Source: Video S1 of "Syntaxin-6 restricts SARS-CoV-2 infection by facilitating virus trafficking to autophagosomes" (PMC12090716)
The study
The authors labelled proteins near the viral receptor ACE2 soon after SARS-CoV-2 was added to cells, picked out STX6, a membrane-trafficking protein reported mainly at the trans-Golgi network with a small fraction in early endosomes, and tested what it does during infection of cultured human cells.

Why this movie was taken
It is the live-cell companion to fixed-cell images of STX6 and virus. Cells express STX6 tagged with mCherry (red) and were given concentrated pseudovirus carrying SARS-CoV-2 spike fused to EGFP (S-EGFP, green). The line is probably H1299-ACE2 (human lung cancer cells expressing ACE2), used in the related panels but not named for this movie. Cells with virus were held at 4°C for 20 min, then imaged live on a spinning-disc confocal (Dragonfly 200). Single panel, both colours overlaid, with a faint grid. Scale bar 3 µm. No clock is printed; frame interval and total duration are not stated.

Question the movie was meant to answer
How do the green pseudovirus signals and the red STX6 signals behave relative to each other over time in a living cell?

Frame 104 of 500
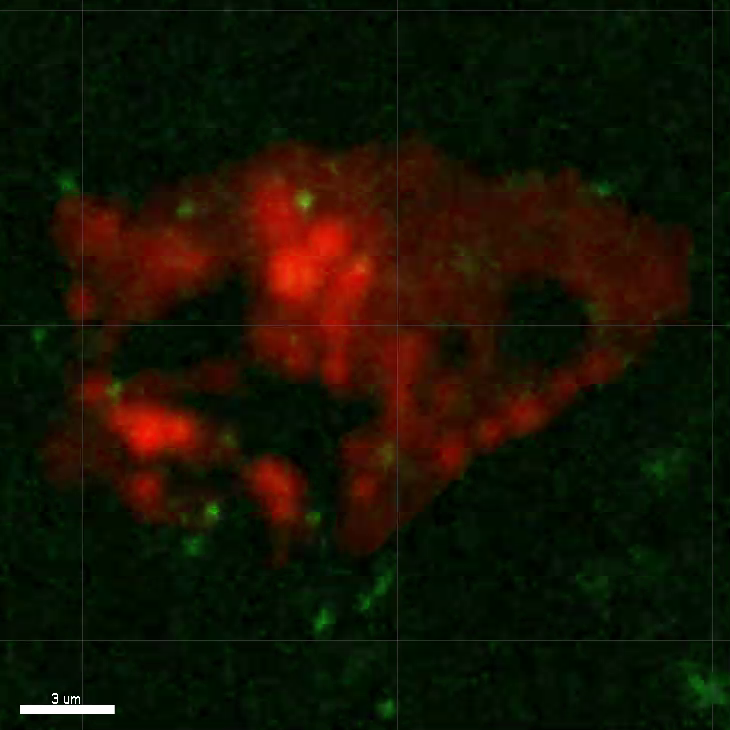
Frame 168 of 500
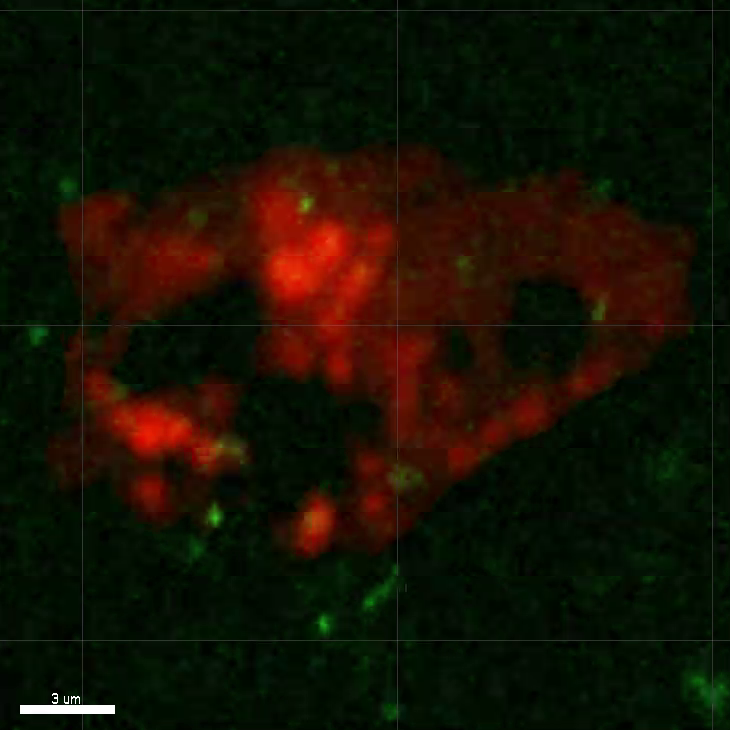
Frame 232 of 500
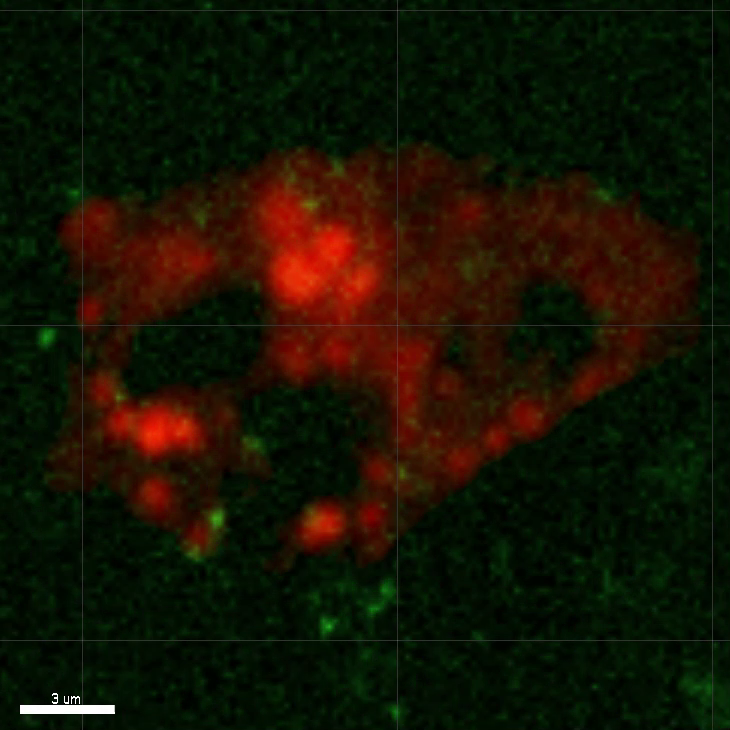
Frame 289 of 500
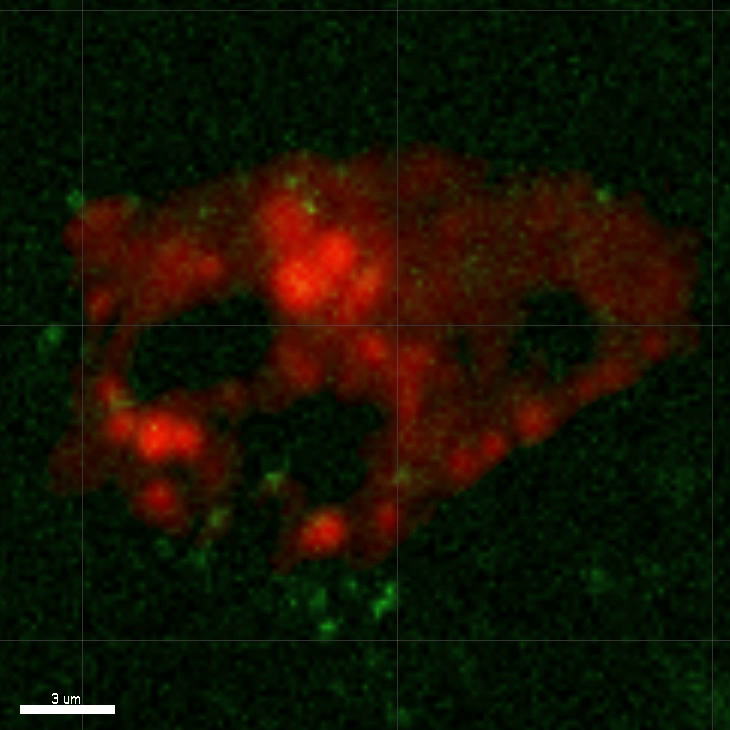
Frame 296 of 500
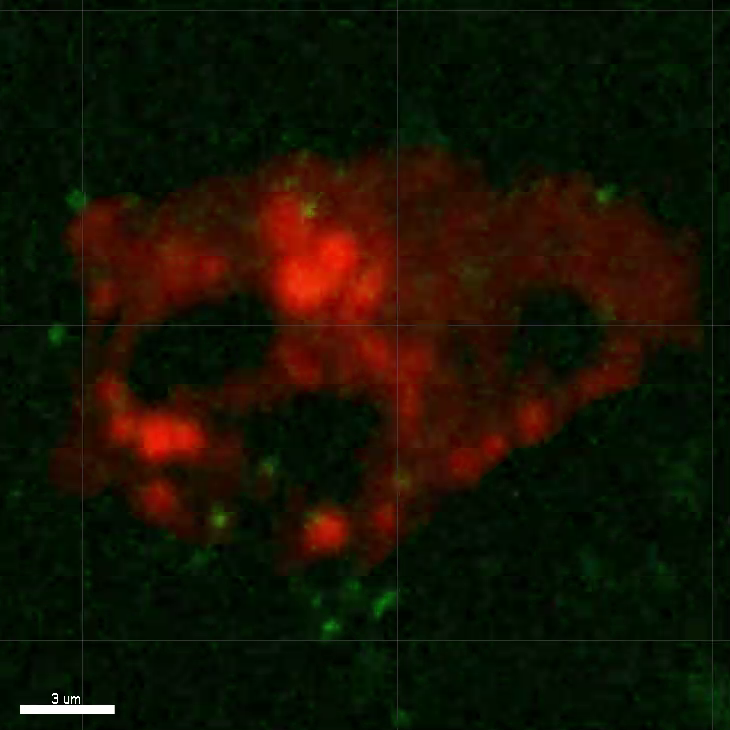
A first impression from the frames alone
An STX6 carrier travels to a stationary virus punctum, passes it and vanishes. Seen: the released body moves stepwise past a resident STX6 body (200-214), turns toward the margin, touches the left-hand punctum (229), lies just below it and dimmer (232-243), and is gone by 257 while S-EGFP remains. Established: STX6 acts mainly in endosome-TGN fusion, so a carrier disappearing near the cell edge is unexpected. Inference: fusion with the surface or another membrane, departure from focus, or a chance route past surface-bound virus.

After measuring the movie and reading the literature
Red carrier skirts virus, dims at cell edge
In one event in one cell, a red STX6-labelled body leaves a cluster, moves about 2.7 µm to the cell edge, passes beside a nearly stationary virus spot without overlapping it and then loses most of its brightness; the movie cannot show whether it fused, broke up or moved out of focus.

What cannot be tested comes first: this movie has one focal plane, no clock, no fusion reporter and no virus-free partner. It therefore cannot show why the carrier disappeared, and the finding rests on one event in one cell.

The motion is real. A red STX6 body leaves the lower-left cluster, descends beside a steady resident body, reaches the cell edge next to the left-hand S-EGFP punctum, dims and is lost as a compact object. The timing needs correcting. The movie holds about 39 real images, each repeated about 13 times: contact begins at 219, dimming at 232 and loss at 245.

The dimming is local. In one aperture measure the body drops 34% and then 45% in successive steps, while four of four reference bodies never drop more than 17%. Bleaching alone is excluded. It is not unique: an automatic test flags 12 large losses in 824 spot-steps, 11 of them elsewhere, many probably linking errors. Sharpness is nearly unchanged over the step but drifts by about 10% around the event, so a small focal shift is possible.

'Vanishes' is too strong. A weaker red spot next appears at the virus punctum and then at more inward positions. It may be the same body, a fragment or another carrier.

The virus link is weak. Centres stay about 0.8 µm apart, with an apparent body diameter near 0.9 µm, so outlines abut without merging. Between 13% and 29% of the lower-left margin lies as close to a green spot. Of two carriers followed to virus at this edge, one stayed and one was lost. Nor is a carrier near the edge inherently anomalous, since mobile Syx6 carriers and secretory partners are already in print.

My best account, about 0.5, is a chance pass followed by movement out of the optical plane. I withdraw one objection to it: the first dimming comes with slight broadening, and simulated blur reproduces much of the peak loss, though not all of the lost signal. Fusion and fragmentation, about 0.2 each, remain open. A faint red strip and later haze favour fusion, but drift contaminates both.

The paper's Figure 4H boxes a different red body meeting the central punctum in this movie and describes coalescence; Figures 5 and 6 show fixed cells. What is left as new is modest: one undescribed pass in the same cell in which an STX6 carrier near virus did not visibly merge with it.

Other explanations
(1) Fusion or collapse into surface or endosomal membrane, about 0.2. For: abrupt loss; faint red strip along the edge at f245; lower-region haze about 10 before, 16-20 after. Against: cell drift and cluster movement contaminate the haze, summed red is lowest just after the loss, not conserved. Needs a pore or pH reporter: not available. (2) Fragmentation or tubulation with a part returning, about 0.2. For: elongated faint remnant, then a smaller inward spot. Against: coarse sampling; identity not continuous. (3) Transfer to a virus compartment or kiss-and-run, about 0.06. For: red at the punctum is 62 at f219 and 64 at f257 against about 46. Against: adjacent carrier blur explains f219; it falls to 44 by f270; centres never merge. (4) Bleaching, global focus or compression alone, about 0.04: 4 of 4 neighbours hold steady, but sharpness drifts slowly by about 10%.

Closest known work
Nearest: PMC10891346 (opened in passages): live mCherry-Syx6 bodies in HeLa move with HIV-1 Gag, immobile to above 2 µm/s; Syx4, SNAP23 and recycling-endosome partners are discussed. Same tag and motile carriers; differs in outgoing Gag rather than incoming virus, with no loss at the edge in the passages read. PMC12090716 (opened): same movie, a different encounter read as coalescence. PMC9359993 (opened in passages): kiss-and-run of Rab5 and Rab11 vesicles; different markers, second-scale timing. PMC2925818 (opened in passages): VAMP4-SNAP23 in membrane ruffling, no STX6 event in the passages read. PMC6453939: listing only. Left as new: only one undescribed pass and loss beside virus, mechanism unknown.

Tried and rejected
First scripts failed on memory and a missing file, redone in a check. Automatic linking swapped this carrier with the punctum's own red, so its track endings were not used. Summed red as a conservation test is contaminated by drift and the cluster. EGFP bleed-through is too small: an off-cell punctum shows red 8-11 for green 53-70. An edge-arrival count gave 12 of 61 detections within 26 px of green, but it repeats the same bodies and includes slow or newly detected spots, so it is not an arrival frequency; it gives no sign of enrichment. The claim 'dimmed without broadening' was dropped after the blur simulation. Tests that cannot be run: depth imaging, fusion reporter, virus-free cells, real speed.

